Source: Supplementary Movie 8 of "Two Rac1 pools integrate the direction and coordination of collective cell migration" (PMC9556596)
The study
The authors image border cells, a small group of cells that migrates together in the Drosophila egg chamber, in dissected egg chambers. They ask how the guidance receptors PVR and EGFR, the GTPase Rac1 and actin filaments relate to the group's migration.

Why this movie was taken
It compares protrusions of border cell groups expressing a dominant-negative (DN) receptor: PVRDN (left), EGFRDN (middle) or both (right). There is no control panel. The frames are computed maps, not raw fluorescence: actin (LifeAct-GFP) was filmed in one central plane and its flow measured by particle image velocimetry, with smoothing in space and time. Colour gives cos(θ), the alignment of local flow with the direction of cell motion, on a printed bar from 0 (dark blue) to -1 (dark red). The paper defines negative values as retrograde flow and positive values as anterograde; the bar shows no positive values. Black is outside the analysed area. 21 frames, 10 s apart, clock 0" to 200". No scale bar.

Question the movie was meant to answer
How is actin flow directed within protrusions over time when PVR, EGFR or both are inhibited?

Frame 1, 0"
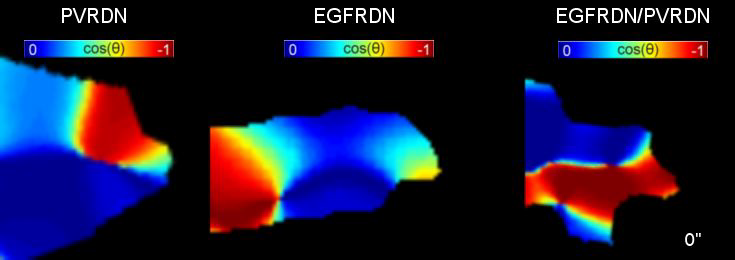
Border cells migrate as a small cluster between the nurse cells toward the oocyte, whose ligands for PVR and EGFR guide them. From other work, these receptors activate Rac to form actin-based protrusions [PMC6718686]. Polymerization against the membrane and myosin contraction can drive actin rearward, and adhesion to nurse cells probably turns some of that force into traction. The movie asks whether actin flow keeps a consistent direction when this guidance input is blunted.

One caution comes first. In companion movies of this study, arrows drawn beside the same kind of map point to the base where the map sits at its printed 0 end, sideways near mid-scale, and to the tip at the printed -1 end. I therefore read the scale as running from -1 (rearward) to +1 (forward), despite its printed numbers.

At the start, no protrusion moves its actin uniformly rearward. The PVRDN protrusion has forward flow in one flank near the front and rearward flow in the other. The EGFRDN protrusion flows rearward through its middle, forward at the base and sideways at the tip. The EGFRDN/PVRDN protrusion carries a forward stream along its axis to the tip, flanked by rearward flow. The map gives direction, not speed, and has no control here.

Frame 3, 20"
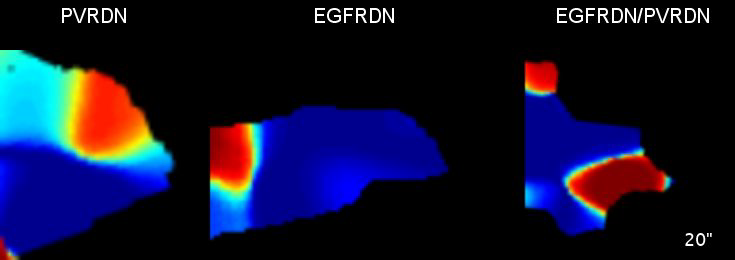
Actin flow is reorienting within seconds, in a different way in each protrusion. In the EGFRDN protrusion, the front turns from sideways to rearward within the first 10 s, and forward flow shrinks to part of the base. The tip edges slightly forward meanwhile, so new assembly at the membrane is probably outpacing the network's rearward movement. Where the forward base meets the rearward middle, actin converges.

The EGFRDN/PVRDN protrusion keeps forward flow in its distal half, but by 10 s the stream no longer starts at the base, and a separate forward patch appears in a side lobe at the rear. Rearward flow fills the space between them. Separate regions of the network therefore seem to be moved independently, perhaps by local contraction or assembly. The PVRDN protrusion is steadier: its forward flank persists with slightly weaker alignment, while most of the opposite flank stays rearward.

Where flow is slow, direction can flip with little real movement, so the map cannot show how much force changed.

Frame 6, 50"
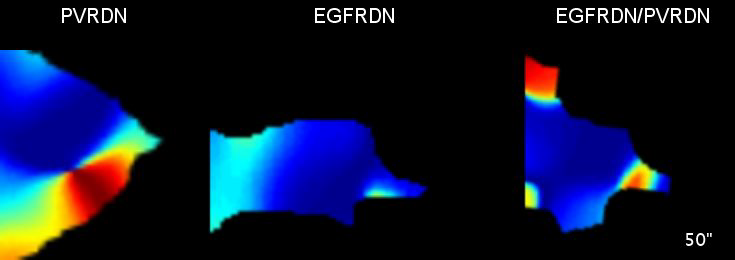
In the PVRDN protrusion, forward actin flow changes flank within about 20 s. Forward alignment weakens in one flank by 30", and by 40" the opposite flank flows forward while the original one has turned rearward, so the earlier steadiness did not last. At 40" and 50" the full range of directions fans around one interior point, as expected where flow swirls or diverges. Competing sites of contraction or assembly could cause this. The tip withdraws after 30", mostly alongside the newly rearward flank.

The EGFRDN protrusion loses its last forward flow at the base by 40" and flows rearward throughout. By 50" the base has become more oblique, the front thins and its tip pulls back. Retraction here therefore goes with nearly uniform rearward flow, probably because assembly no longer keeps up with it.

In the EGFRDN/PVRDN protrusion, the distal forward stream shortens from its rear, then collapses to a small patch between 40" and 50" as the slightly extended tip withdraws and rearward flow takes over. The side lobe stays forward, so the network still acts regionally.

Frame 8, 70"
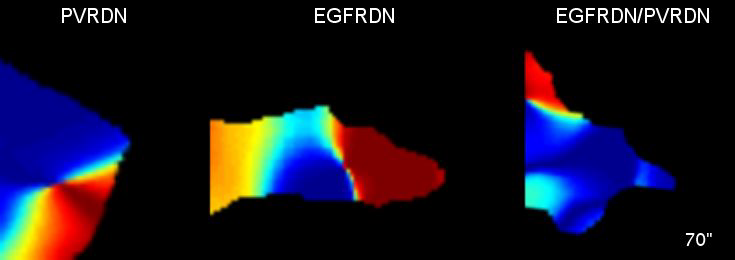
In the EGFRDN protrusion, the front reverses from rearward to coherent forward actin flow within 10 s. At 60" the whole tip flows forward while still withdrawn, and by 70" it has broadened and advanced. The reversal precedes the advance, so actin carried into the tip, or bulk forward movement of the tip, may help push the edge out. The middle still flows rearward, so actin diverges across the sharp boundary behind the tip, which probably requires new assembly or network stretching there. The base becomes steadily more forward, and actin converges where it meets the middle, perhaps through local myosin contraction. Inhibiting EGFR therefore does not hold this protrusion in one flow state.

The PVRDN protrusion keeps forward flow in its new flank and strong rearward alignment in the other. The point between them shifts rearward as the tip withdraws, suggesting the pattern is carried with the retracting network.

The EGFRDN/PVRDN protrusion loses its remaining distal forward patch by 60". Rearward flow then fills most of it while its tip barely moves; only its side lobe remains forward.

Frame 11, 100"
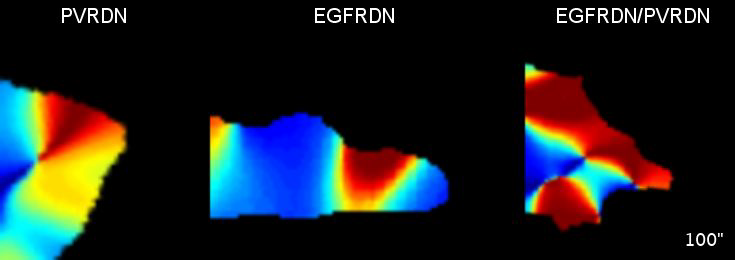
The doubly inhibited protrusion rebuilds a forward actin stream, starting from its rear. In EGFRDN/PVRDN, forward flow spreads from the side lobe along one flank from 80" and reaches the tip by 100", while the opposite lobe turns forward separately. The tip hardly moves, so incoming actin is probably disassembled or compacted there, or flows too slowly to displace the edge. The back-to-front order fits a push or pull that begins in the lobe better than rearward drive from assembly at the tip, though smoothing may exaggerate the apparent spread.

The EGFRDN protrusion's coherent forward front does not last. The extreme tip turns rearward by 90", leaving a forward patch along one flank behind it, so the two flows now converge within the front and the tip holds its advanced position. The forward base peaks at 80", then is mostly lost by 100".

In the PVRDN protrusion, the forward flank weakens by 90", but by 100" forward flow covers almost the whole front, strongest in the opposite flank. Withdrawal stops at 80" and the tip edges forward as this happens, again pairing edge advance with forward flow.

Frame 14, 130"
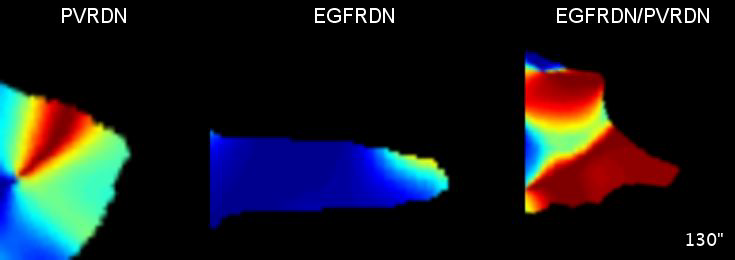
The doubly inhibited protrusion now joins its separate flow regions into one forward actin stream. In EGFRDN/PVRDN, the forward flank and the opposite lobe nearly merge at 110", and by 120" they form a continuous stream to the tip that persists at 130". The original side lobe stays forward, but an oblique band now separates it from the stream, so the lobe is not obviously sustaining the flow. The tip edges forward, as expected if some of the delivered actin, or bulk movement, extends it.

The EGFRDN protrusion does the opposite: its forward patch fades, and by 130" rearward flow fills almost all of it, leaving only oblique flow along one edge of the tip. The side bulge flattens, yet the tip holds position, so assembly at the edge is probably balancing the rearward movement.

The PVRDN protrusion advances its tip until 120" while forward flow covers its front, then gives up part of that gain by 130". By then the forward sector has narrowed to one flank and the rest of the front has turned sideways.

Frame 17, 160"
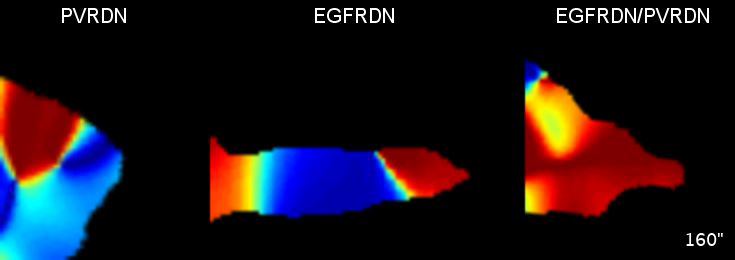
The EGFRDN protrusion restarts forward actin flow at its front and then its base, repeating the two-ended pattern seen around 70". Forward flow starts along one edge of the tip at 140" and fills the tip by 150"; the base follows, becoming forward by 160". The tip advances as this flow returns, again linking extension to actin moving into the tip. The middle stays rearward, so actin diverges behind the tip and converges near the base. In the study's wild-type companion movie, rearward protrusion flow also meets forward flow at the base, so that contact is not peculiar to EGFR inhibition. Two tip episodes cannot establish a rhythm.

The EGFRDN/PVRDN protrusion now has nearly global forward flow. Its side lobe flattens at 140" as the oblique band shrinks to an island, perhaps as the network becomes better connected. The tip lengthens at 150", then partly withdraws.

In the PVRDN protrusion, the forward flank broadens toward the base while the front turns obliquely rearward and the tip withdraws slightly. A second point where directions meet appears nearer the front. Direction is less certain in this panel from about 130", where companion arrows agree less well.

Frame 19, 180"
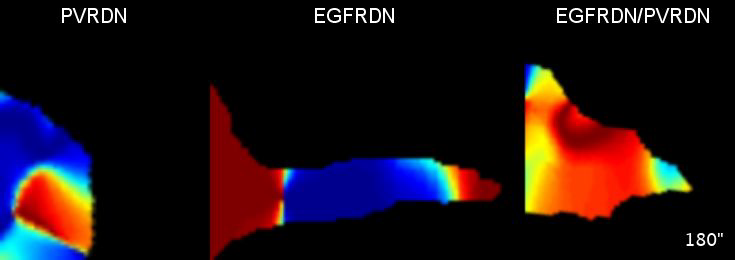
The EGFRDN protrusion elongates while its actin converges at the base and pulls apart behind the tip. The tip advances throughout, faster after 170", as forward flow fills the widening base and retreats distally to the extreme tip. By 180" the base switches almost directly from fully forward to fully rearward, so two opposing flows meet head-on at the neck of the protrusion. Local contraction or disassembly could absorb actin there. At the other end, the forward tip and rearward middle must separate, probably needing new assembly or network stretching. Extension therefore proceeds although most of the shaft flows rearward; only its end moves with the edge.

The PVRDN protrusion swaps its forward flank again: the old flank weakens by 170", when the whole front flows rearward, and is lost by 180", when the opposite side becomes forward. Its front keeps withdrawing.

The EGFRDN/PVRDN protrusion's near-global alignment loosens. Its tip flow turns oblique by 170" and stays so as the tip tapers and extends slightly; behind it, flow remains forward but less precisely aligned. Direction is thus unstable in all three.

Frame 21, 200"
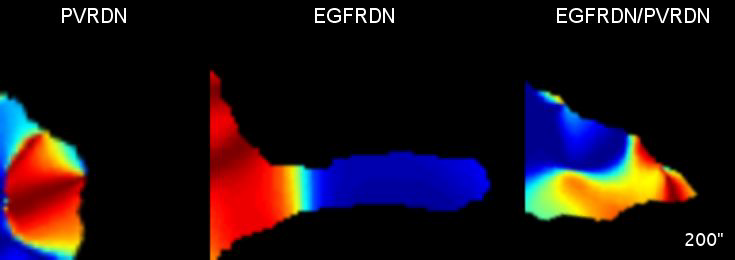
The EGFRDN protrusion loses forward flow at its tip as its extension turns to retraction. At 190" the tip narrows and edges forward, with forward flow confined to its slender end. By 200" that end has withdrawn and the whole distal protrusion flows rearward, so edge and network now move back together, as at 50". Reduced assembly at the tip, with rearward pull continuing, could explain this. The base stays forward and still meets the rearward shaft at the neck, although the boundary is softer. This arrangement resembles the wild-type companion, where rearward protrusion flow meets forward flow at the base.

The EGFRDN/PVRDN protrusion splits again: its rear flank turns rearward by 200" after a local swirl at 190", while its tip regains forward flow and holds its length.

In the PVRDN protrusion, withdrawal pauses after 190" as forward flow broadens across most of the front.

Forward flow therefore appears under all three inhibitions, alternating with rearward flow. With one protrusion each and no control panel, the movie cannot attribute this instability to receptor loss.

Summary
Border cells extend protrusions by assembling actin at the membrane, while assembly pressure and myosin contraction can move the network rearward. From other work, PVR and EGFR guide this through Rac [PMC6718686]. Here, with these receptors inhibited, actin flow reverses within tens of seconds. I read the map's printed 0 end as rearward and its -1 end as forward, because flow arrows in the companion movies show this.

The PVRDN protrusion divides into flanks with opposite flow, and its forward side switches around 40", 100" and 180". Its tip withdraws from 30" to 80", advances until 120" with forward flow across the front, then withdraws again until 190".

The EGFRDN protrusion flows mostly rearward, with forward episodes at base and tip around 60–80" and 150–170". It elongates overall, but at 200" its distal part is rearward and its tip is withdrawing.

In the EGFRDN/PVRDN protrusion, a forward axial stream collapses by 50" into mostly rearward flow. A new forward stream forms by 100", becomes nearly global at 160", then breaks up by 200". Its tip advances only slightly.

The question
The movie answers this partly. Rearward flow persists when PVR, EGFR or both are inhibited, but it is interrupted by forward flow. In PVRDN opposite flows share the protrusion (0", 50", 180"). In EGFRDN rearward flow fills the shaft while base and tip turn forward and back (70", 160", 200"). In EGFRDN/PVRDN nearly all of the protrusion flows rearward at 70" and forward at 160".

Over the movie, rearward flow occupies on average about 35% of the distal two-thirds in PVRDN, 75% in EGFRDN and 31% in EGFRDN/PVRDN. In the wild-type companion it occupies about 88%. This suggests weaker retrograde flow, most clearly with PVR inhibited, but rests on one protrusion each. PVRDN direction is also less certain from about 130", where companion arrows agree less well. Direction maps alone do not report speed or force, or what each receptor contributes.

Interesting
First, edge movement tends to follow distal flow in EGFRDN. Its tip advances when the front flows forward (70", 160") and withdraws when it flows rearward (50", 200"), although it can also advance or hold during rearward flow (20", 130"). I am fairly confident of the tendency, less of the cause: forward flow could push the edge or simply be bulk movement with it. Photoactivated actin, tracked with the membrane, would separate these.

Second, in EGFRDN opposing flows converge at the neck and diverge behind the tip, most clearly at 180". The wild-type companion shows similar convergence at the base, so myosin contraction there may be retained. Confidence is moderate for the pattern, low for the cause. Myosin imaging with local myosin inhibition would test it.

Third, double inhibition permits nearly global forward flow at 160", after separate regions join from 110". Without receptor-driven assembly at the tip, the network may be pushed or carried forward from the base. Residual signalling is an alternative. Confidence is low from one protrusion. Replicates with controls, Rac1 activity imaging and laser cuts between regions could distinguish these.

